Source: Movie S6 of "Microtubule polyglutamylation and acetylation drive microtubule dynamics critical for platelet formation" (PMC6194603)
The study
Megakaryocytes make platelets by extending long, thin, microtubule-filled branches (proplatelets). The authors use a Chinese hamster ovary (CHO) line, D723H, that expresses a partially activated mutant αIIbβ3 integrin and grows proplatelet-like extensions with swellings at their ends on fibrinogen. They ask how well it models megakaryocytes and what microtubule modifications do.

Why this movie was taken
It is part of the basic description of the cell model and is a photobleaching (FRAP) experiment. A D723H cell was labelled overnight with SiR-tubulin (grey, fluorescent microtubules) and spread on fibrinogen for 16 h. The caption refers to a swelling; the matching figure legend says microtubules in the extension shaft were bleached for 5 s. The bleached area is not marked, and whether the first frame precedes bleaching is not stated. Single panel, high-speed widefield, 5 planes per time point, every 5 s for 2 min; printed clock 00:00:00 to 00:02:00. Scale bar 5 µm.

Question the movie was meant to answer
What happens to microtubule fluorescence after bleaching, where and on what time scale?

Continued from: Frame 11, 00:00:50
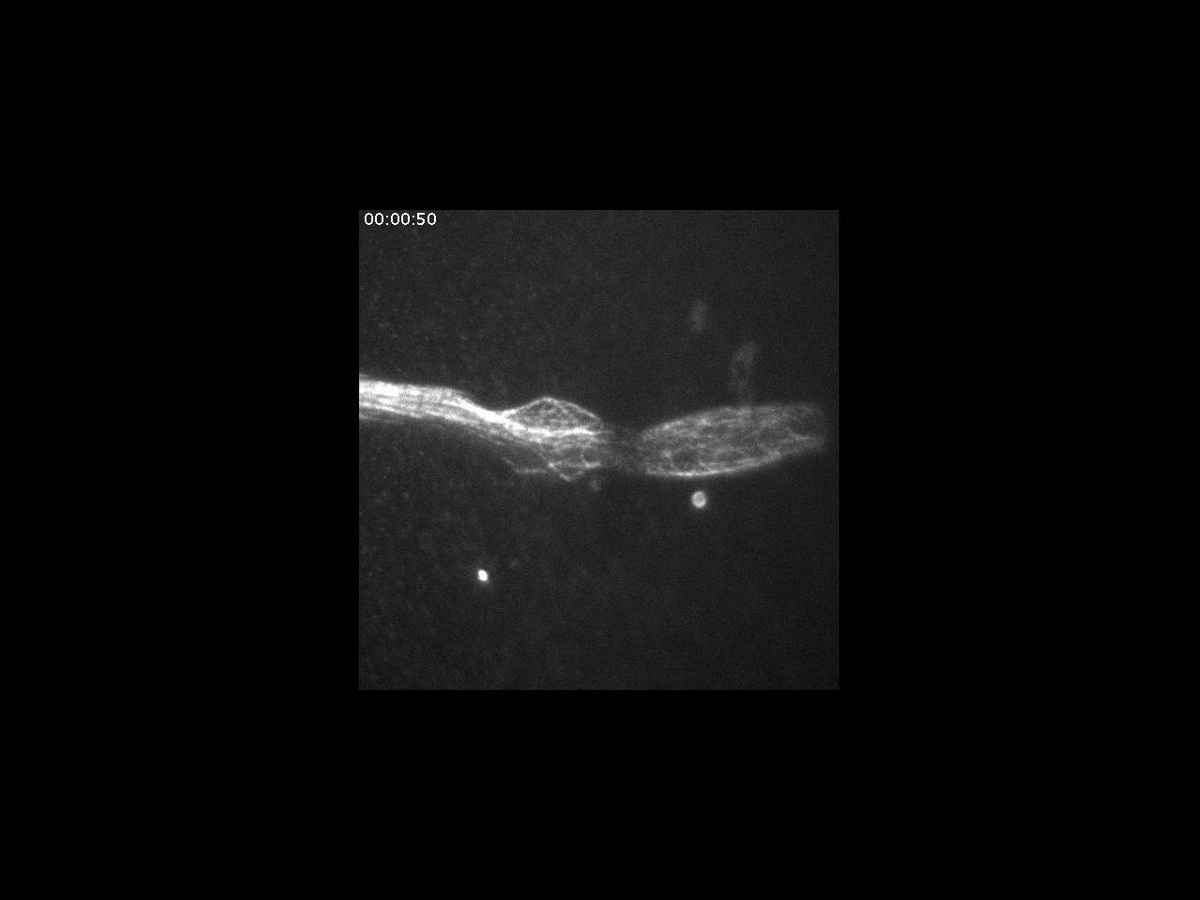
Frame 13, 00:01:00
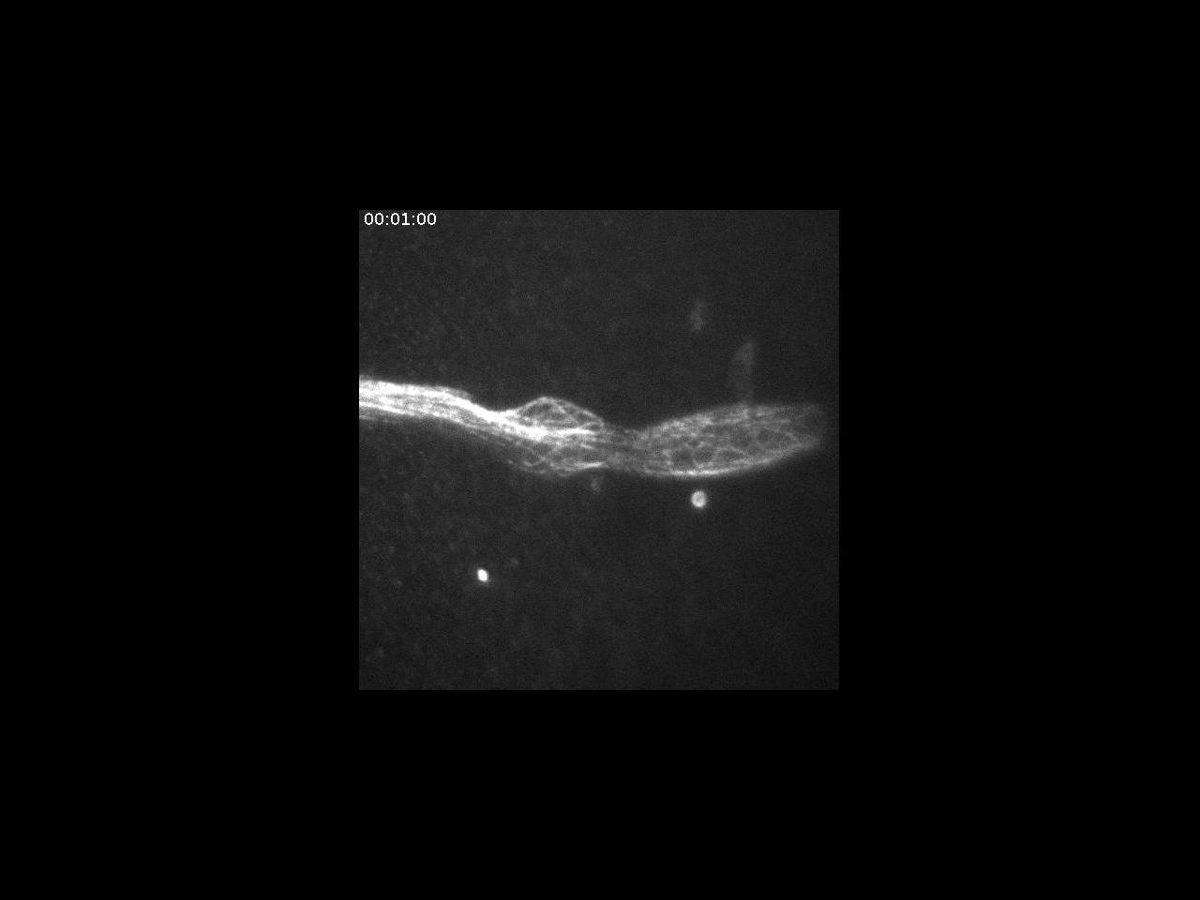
The bleached waist carries visible SiR-tubulin-labelled microtubules again, 15 s after the dark band first appeared. At 55 s, faint strands crossed part of the gap and the swelling-side edge had softened. By 60 s, lengthwise filaments connect bulge and swelling at about half their pre-bleach brightness. This strengthens the case that the process was never severed.

The band fades without narrowing, so the signal is rising along its whole length rather than closing in from the sides. That fits dye rebinding to microtubules still in place better than labelled filaments advancing from the edges, although a scatter of fast-sliding filaments could look similar. The main bright bundle still ends almost exactly at the shaft-side bleach edge, so it is not sliding forward as a block. Its faint continuation has relit to roughly half of what it was before bleaching, about the same as the rest of the waist. A bright strand along the lower margin may have advanced about 0.5 µm, too little to prove transport.

The bulge's lower V has relaxed into a shallow curve while its dome stays peaked over newly distinct crossing strands, so local bending continues alongside recovery.

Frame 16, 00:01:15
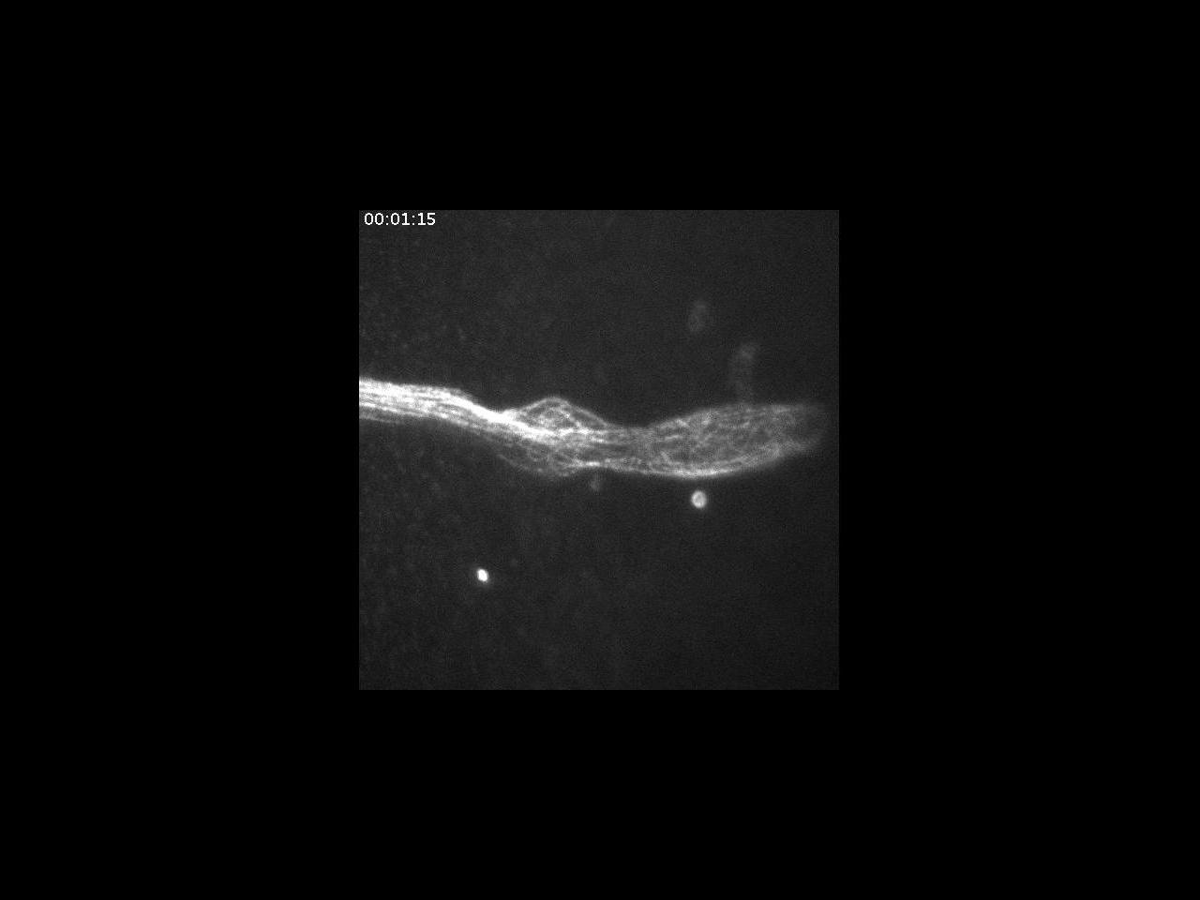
The microtubule array across the waist has regained roughly two thirds of its SiR-tubulin signal, 30 s after the bleach band appeared, having passed the half-way point at about 65 s. Recovery is uneven. The lower margin linked bulge and swelling by about 65 s, at some three quarters of its earlier level, and has held there since, while the upper waist reaches only a little over half. Recovery is therefore incomplete.

The bright bundle's blunt end has frayed: by 70 s it was breaking into thinner strands, and these now stand out about 1 µm into the bleached zone. Slow sliding or growth of filaments from the bundle would do this, but so would dye relighting the bundle's own bleached continuation. The strands do not decide it. The bleached zone as a whole has become shallower without becoming shorter, which favours recovery in place over filling from the sides. Why the dense upper bundle lags is unclear; tightly packed microtubules may regain dye more slowly, or may be more stable.

The bulge keeps its peaked dome while strands beneath it shift and cross anew, so filament rearrangement accompanies the refilling.

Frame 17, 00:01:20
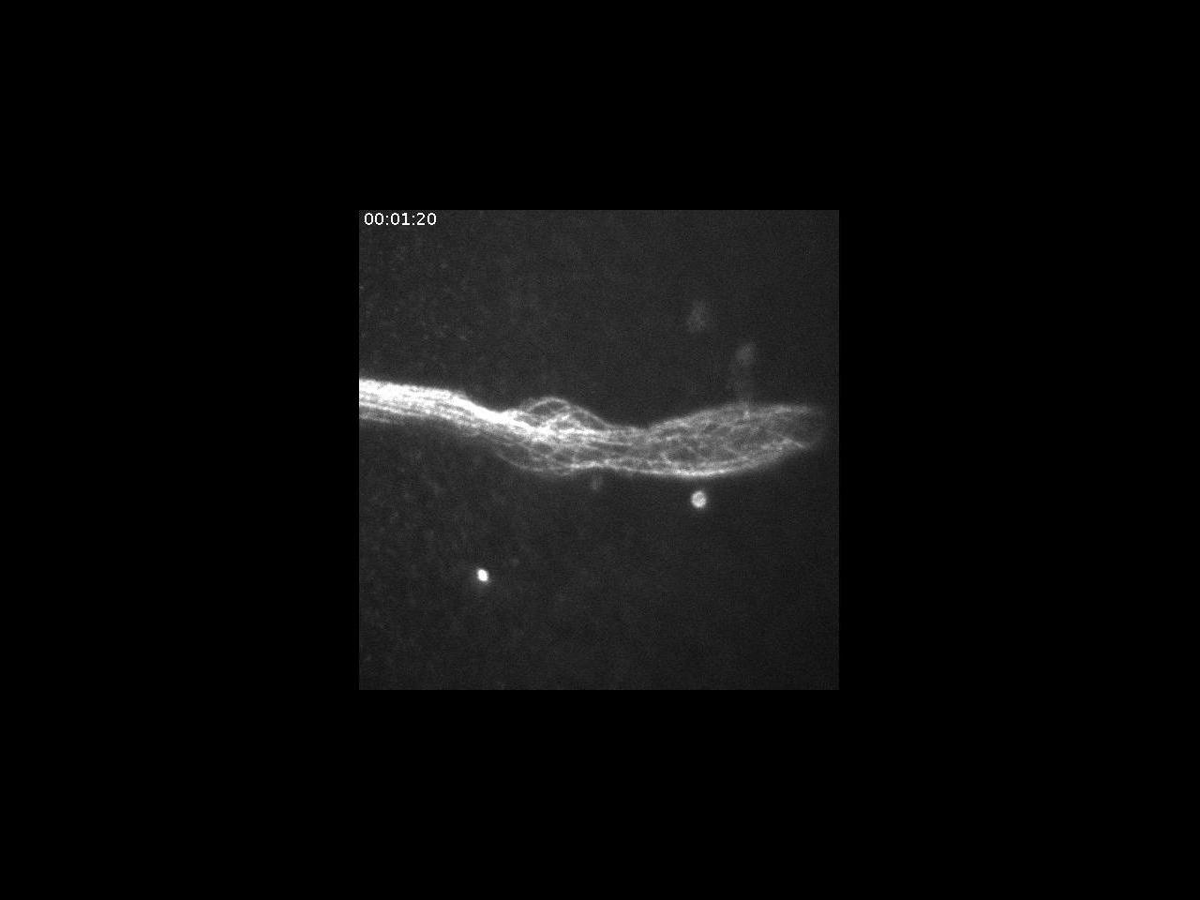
The microtubules in the bleached waist are becoming easier to follow as their SiR-tubulin signal rises. A thin, straight strand now stands out about 2 µm farther into the central waist than the bright streak seen 5 s ago. A fainter line already lay along the same path, so this is probably a filament brightening along its length rather than a tip advancing at 0.4 µm/s. A strand ran at about this position before the bleach too, as expected if the filament stayed and regained dye, although a new filament sliding along the same track could look the same. The swelling and shaft also look slightly brighter at this moment, so a focus change may add to the contrast. The waist as a whole stands at roughly 70 to 80% of its earlier signal, so refilling remains incomplete.

In the bulge, the single peaked dome has become two overlapping arches, with a bright strand rising diagonally from the main bundle to where they meet. Filaments have probably bent or slid apart under load there. Below, pockets framed by filaments are distinct, so this remodelling continues beside the bleached region.

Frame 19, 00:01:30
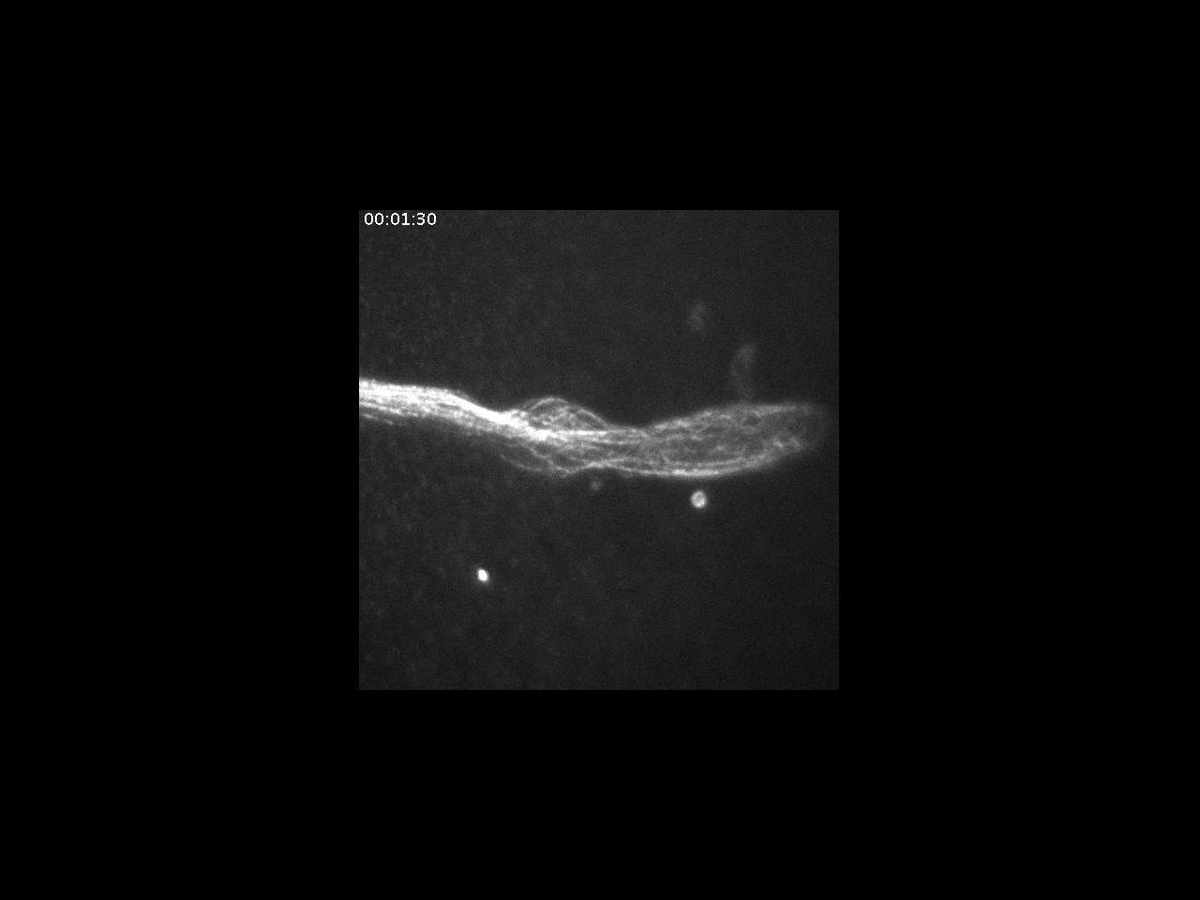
Refilling of the waist continues gradually, and the SiR-tubulin signal now stands at about three quarters of its pre-bleach level, 45 s after the dark band appeared. The thin strand in the central waist has kept its position for 10 s, so it is a filament lying in place, not one being driven steadily toward the swelling. The main bundle is straighter and brighter and still ends abruptly, about 1 µm past the original bleach edge. A fainter extension now continues from it and bends toward the swelling. This could be a few labelled filaments running ahead or the bleached part of the same bundle partly relit, and the fixed strand beside it favours relighting. In the upper waist the remaining dim zone lies about 1 µm nearer the swelling than at first, a hint of slow sliding toward the tip that local reshaping could also produce.

Near the swelling's tip, a filament running along the lower side kinked into a sharp peak by 85 s and a zigzag by 90 s. That resembles buckling under compression. In other epithelial cells such bends form when dynein moves one part of a microtubule toward a pinned point, without any need to push on a membrane [PMC4790857]; here the motor is unlabelled. In the bulge, the diagonal strand is gone and the two arches have given way to a broad dome over crossing filaments, so bending there is still reversible.

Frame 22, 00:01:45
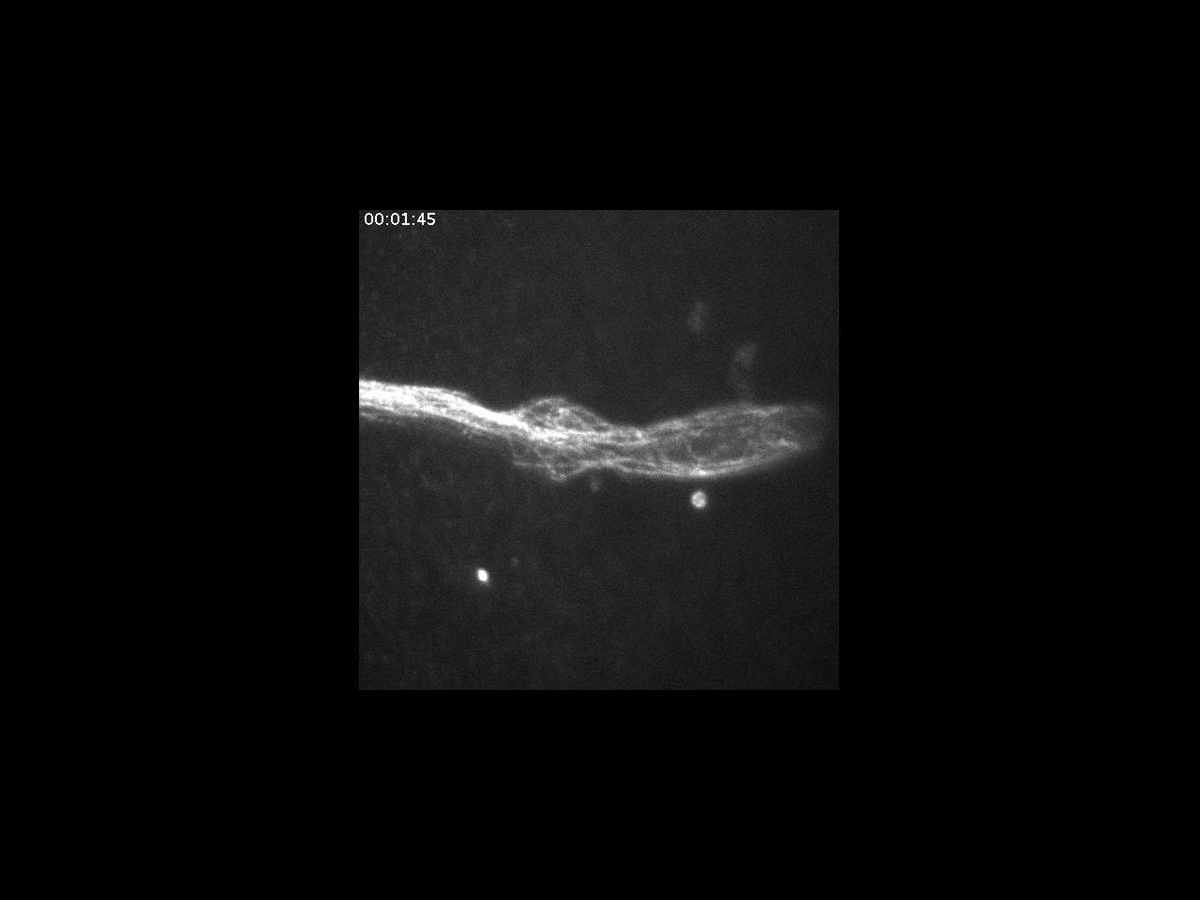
Labelled microtubules now run through most of the upper waist, about 60 s after the dark band appeared, and the waist as a whole has regained some 85% of its SiR-tubulin signal. The main bundle's blunt end, still recognisable at 100 s, has faded into its continuation by 105 s: two thinner, near-parallel strands run to a bright spot about 2 to 3 µm farther on, at the swelling's entrance. The upper strand brightened step by step rather than in one 5 s jump, so no transport speed can be read from it. The two strands frame a small oval gap much like the one seen there just before the bleach. In the interval up to now, the recovered waist has resembled its pre-bleach pattern about as well as unbleached parts of the swelling resemble theirs. That fits persistent microtubules regaining dye, although incoming filaments guided along the same tracks could restore a similar pattern. The middle of the waist remains dimmer.

In the bulge, the lower margin bent into a corner by 95 s and now curves around a filament-poor pocket, while the dome has broken into crossing strands. The zigzag near the tip has straightened, which fits reversible buckling.

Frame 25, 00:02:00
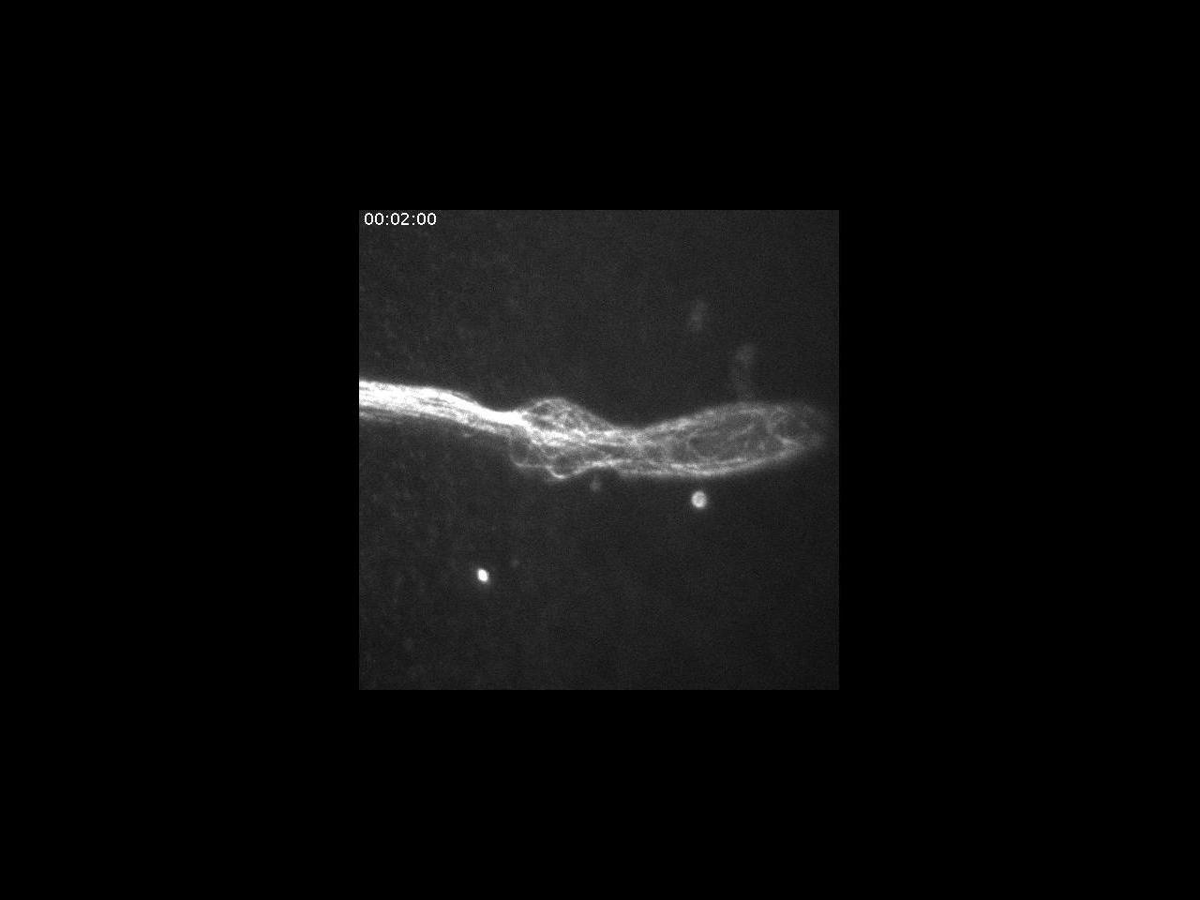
The waist has regained about 90 to 95% of its SiR-tubulin signal 75 s after the dark band appeared, and the bleach edges can no longer be picked out. Strands in the upper waist and along the lower margin persisted from 105 to 120 s while the signal still crept upward, so recovery is slowing but had not clearly stopped. The waist's middle is still slightly dim, which may be residual bleaching or just a filament-poor gap like those in the swelling. The bright spot at the swelling's entrance has dispersed, so it was probably a transient crossing, not the front of an arriving bundle.

Filaments keep bending on both sides. At the bulge's lower margin, the pointed corner has rounded into a smooth hook, while a nearly straight strand nearer the shaft bowed outward by 115 s. Angled filaments have reappeared near the tip.

Overall, the constant bending shows mobile microtubules, but the fluorescence return by itself does not. It was nearly even along the gap from the first 5 s and largely restored strands where strands had been, which points to dye exchange on persisting microtubules as a main contributor. Sliding and growth may add to it, but the movie does not separate them.

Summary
The D723H cell holds a dense microtubule bundle in its extension shaft. The bundle splays into a mesh in a small bulge, gathers at a waist, and fans into a terminal swelling. From 0 to 40 s, before bleaching, filaments bent, crossed and straightened within 5 to 10 s while the outline barely changed, so the array was already mobile; the shaft's pattern changed much less. Between 40 and 45 s SiR-tubulin signal vanished across the waist, leaving a dark band 4 to 5 µm long at half depth with both flanks in place. Signal rose from about 17% to nearly 40% of its earlier level by 50 s, about half by 60 s, 60 to 65% by 75 s, three quarters by 90 s and 90 to 95% by 120 s. The middle gained as much as the edges in the first 5 s, and the band faded without narrowing. The main bundle's blunt end was still recognisable at 100 s and had faded into its continuation by 105 s. Bending continued on both sides. Motors and filament growth are likely drivers of the bending; neither motors nor filament ends were labelled.

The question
Fluorescence returns to the bleached waist between bulge and swelling, starting within 5 s of the first dark frame (45 s). Half of the lost signal is back after about 15 to 20 s and most of it within 75 s, still creeping up at the end; the swelling did not dim meanwhile, so imaging itself bleached little. The movie answers where and how fast clearly, for one cell. It does not show that microtubules moved in. The even, non-narrowing recovery, and strands that reappeared much where they had been, fit dye exchange on microtubules that stayed. Taxane-based probes bind tubulin reversibly [PMC12701065], and the dimmed haze beside the cell largely refilled within 5 s, probably from mobile probe. Fast sliding or growth, dye recovery and focus shifts remain possible contributors. No direction of transport is established; a drift of about 1 µm of the residual dim zone toward the swelling in the upper waist is only a hint.

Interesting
1. The lower margin of the waist regained about three quarters of its signal by 65 s, while the dense upper bundle was only half recovered and kept a blunt end until about 100 s. Dye may exchange more slowly on packed microtubules, or stable and mobile microtubules may coexist. Moderately sure of the difference, unsure of the cause. Test: repeat the bleach with tubulin that is itself fluorescent or photoactivatable, which cannot recover by dye exchange, then stain the same cell for acetylated or polyglutamylated tubulin.

2. Filaments formed corners, peaks and, near the tip, a zigzag at 90 s that later straightened; a small ring appeared there at 15 s and was gone at 20 s. This suggests compressive load and reversible buckling, perhaps failed steps toward a coil. In other epithelial cells dynein bends microtubules by moving them toward pinned points [PMC4790857]. Sure of the bending, unsure of the force or that the ring was a coil. Test: faster volumetric imaging with dynein, kinesin or myosin inhibition.

3. A rounded, filament-poor pocket in the lower bulge kept its place through at least the first 40 s while filaments around it moved; others came and went in bulge and swelling. Organelles may keep filaments out, or they may be mesh gaps. Low confidence. Test: co-label mitochondria, endoplasmic reticulum and lysosomes.

